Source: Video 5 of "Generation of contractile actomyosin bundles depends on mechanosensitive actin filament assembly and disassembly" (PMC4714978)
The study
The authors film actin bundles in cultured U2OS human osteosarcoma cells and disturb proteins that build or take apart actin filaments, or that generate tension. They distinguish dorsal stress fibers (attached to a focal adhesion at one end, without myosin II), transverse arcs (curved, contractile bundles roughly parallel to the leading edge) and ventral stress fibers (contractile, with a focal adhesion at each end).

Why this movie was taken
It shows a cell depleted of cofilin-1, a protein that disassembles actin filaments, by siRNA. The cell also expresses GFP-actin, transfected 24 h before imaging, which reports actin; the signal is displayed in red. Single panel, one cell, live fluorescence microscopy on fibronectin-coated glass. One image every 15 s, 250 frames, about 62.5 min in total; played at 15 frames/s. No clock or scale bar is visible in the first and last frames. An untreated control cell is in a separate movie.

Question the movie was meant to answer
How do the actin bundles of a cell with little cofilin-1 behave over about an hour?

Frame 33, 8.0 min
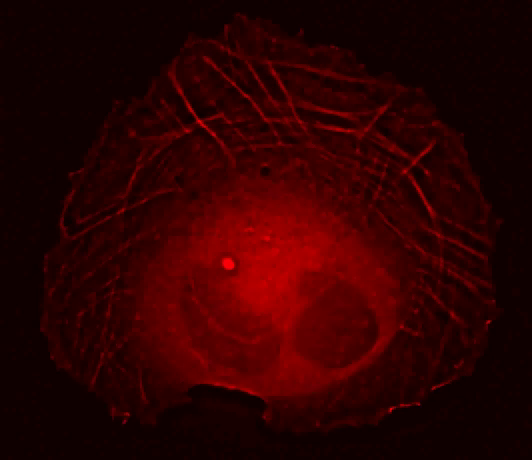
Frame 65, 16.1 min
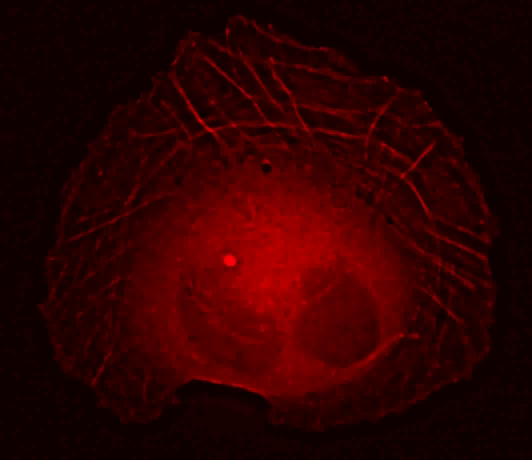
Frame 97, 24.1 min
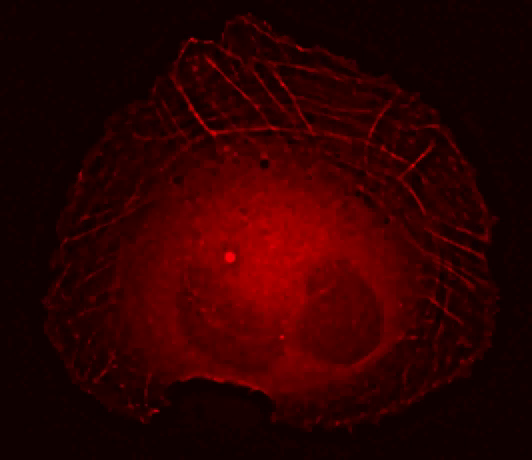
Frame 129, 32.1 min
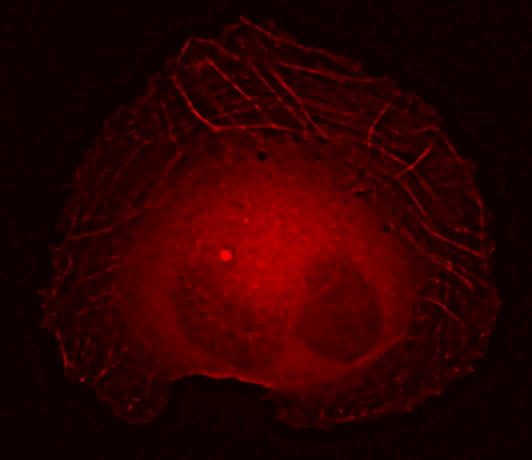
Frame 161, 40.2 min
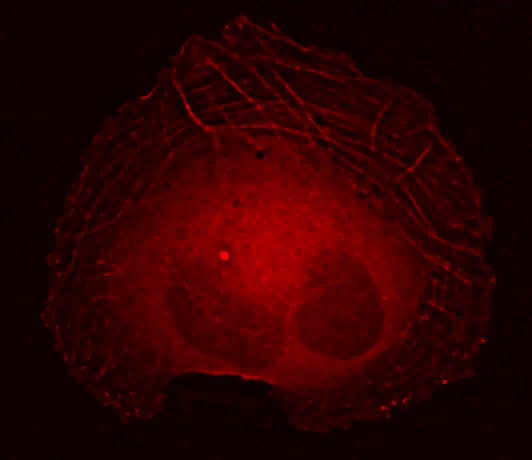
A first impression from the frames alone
The arc network breaks its left-right symmetry: one flank loses its long bundles while the other gains a dense parallel set. Frames: the arc system initially reaches around toward both flanks. Later the arc effectively ends at its corner with the thickest radial fiber, the flank beyond that corner contains mainly short fragments, and the opposite front-flank sector gathers long parallel strands and an edge bundle. The inner parts of several frontal radial fibers bend toward the enriched flank. The notes describe the local events, but not a single cell-wide trend. Inference: loss of one mechanical end could make tension one-sided and recruit more bundles to the other side, giving positive feedback. With little cofilin-1, strands may persist where they align and so amplify the asymmetry. It could also mark a slow turn of the cell's polarity axis.

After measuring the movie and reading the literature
Actin cables gather on one side
In the one filmed cell with little cofilin-1, long actin cables became denser and better aligned at the front and right and sparser on the left over an hour; the cause is untested, and one normal cell also became more one-sided in cable alignment but not in cable density.

What cannot be tested comes first. There is one cofilin-1-depleted cell and one control, with no marker of myosin, adhesions or force. Neither the cause of the asymmetry nor a role for cofilin-1 can be established here.

The observation itself holds in that 1 of 1 cell. The arc first spans the front. Its left branch detaches between about 12 and 28 minutes, and parallel strands plus an edge bundle build up at front-right. With fibers split at sector borders, long-fiber density rises from 54-56 to 70-76 in the right sectors and falls from 50-63 to 38-47 in the three outer left sectors. The right-minus-left difference goes from 1 to 28 (p 0.02), orientation-order difference from 0.03 to 0.25, and spread between sectors from 6.2 to 15.1.

Several results narrow this. The sector just left of the axis does not lose fiber, the front centre also gains, and an earlier filter found little change on the far-right flank. With whole fibers assigned to one sector the starting asymmetry depends on the midline, and the left first gains fiber before losing it. The density difference becomes large only in the last third. Mean actin signal does not become lopsided. Saturation, spliced frames and left-side defocus do not explain the result.

The control cell divides the finding. Density does not become lopsided there: a starting difference of about -12 shrinks to between -5 and +1. Order does become more one-sided at two of three axes (0.04 to 0.24; 0.05 to 0.17; 0.03 to 0.06). Alignment on one side is therefore not peculiar to depletion; the density difference was seen only in the depleted cell, 1 of 1 against 0 of 1, which is too few to generalise.

One-sided tension is possible but untested. Detachment does precede the density change, and inward flow was faster on the right in frames 0-36 and 84-156, but it was equal or slower there in the other epochs. Order was already rising during detachment. A turning polarity axis has mixed support: fibers and the nuclear region shift, while the outline hardly rotates.

My reading is local arc remodelling, with front-right arcs remaining separate around lasting dorsal fibers. The general defect, impaired arc fusion with stable dorsal fibers, is the authors' own result (Fig. 9-figure supplement 1F and Video 5 legend). Chiral actin papers describe a different, handed process on islands, which cofilin depletion reduces or leaves unchanged. What is left as new is a measured flank difference in one cell.

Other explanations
1. One-sided tension with positive feedback (about 15%). For: detachment precedes the late density asymmetry; inner radial fibers look kinked to the right (by eye); inward flow was faster on the right in frames 84-156 (mean 0.23 vs 0.14 px/min, SEM 0.02-0.03). Against: order was already rising during detachment; density asymmetry becomes large more than 10 min after it; flow is not consistently faster on the right: frames 0-36 0.47 right vs 0.26 left, 36-84 0.27 vs 0.33, 156-204 0.27 vs 0.26, 204-241 0.40 vs 0.47. This corrects my earlier statement of no flow difference. Correlation flow is lower than some early kymograph slopes (about 1.7-1.8 px/min), so its absolute values are uncertain.

2. Slow polarity turn (about 10%). For: fiber orientation at 30-72 deg goes from 4 to 30 deg and the nuclear region shifts about 6.5 px. Against: outline orientation changes by under 10 deg; front and flank edge radii change by at most 23 px and the cell does not advance (the rear notch changes more, 35 px).

3. Chiral swirling (about 5%). For: radial fibers tilt, then bundles become parallel, as in that sequence. Against: free cell, unknown image handedness, and cofilin 1 and 2 knockdown reduces it in fibroblasts or has no clear effect in keratinocytes.

4. Artefact or midline choice as main cause (about 7%). Midline matters for the starting value, but between-sector spread also rises.

5. Chance remodelling unrelated to cofilin-1 (remaining 8%, and overlapping with the main reading). One cell per condition cannot separate this.

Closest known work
PMC4714978 (source, opened): nearest. Same: unfused parallel arcs and stable dorsal fibers after cofilin-1 depletion, same movie. Left as new: only the measured growth of a density and alignment difference between flanks in this one cell.

PMC6432717 (opened in part): fibroblast actin goes from radial through one-directional tilt to parallel fibers; cofilin 1 and 2 depletion in keratinocytes gave no apparent change. Differs: circular islands, handedness, no flank comparison in the passages read.

PMC9922260 (opened in part): cofilin 1 and 2 knockdown inhibits the chiral tilt in fibroblasts. Differs: confined cells, population handedness.

PMC4678118 (opened in part): loss of both ADF and cofilin-1 accumulates stress fibers; nothing on arc flanks in the passages read.

PMC6281606 (opened; search returned references only): no test of this point.

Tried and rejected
An early mask covered the whole frame and was dropped. A first line filter gave 55-80% area fractions everywhere and was replaced by traced fibers whose overlays match visible bundles. Whole-fiber assignment to sectors was midline-sensitive and was supplemented by splitting fibers at borders. Phase-correlation flow failed and was replaced by cross-correlation that recovered an imposed shift.

Claims I withdrew on checking: that the control cell becomes lopsided in bundle density (it becomes more even); that long-fiber density on the right hardly changes (it rises from 54-56 to 70-76); that inward flow never differs. Arc fusion events and the bend of radial fibers were not counted or measured.

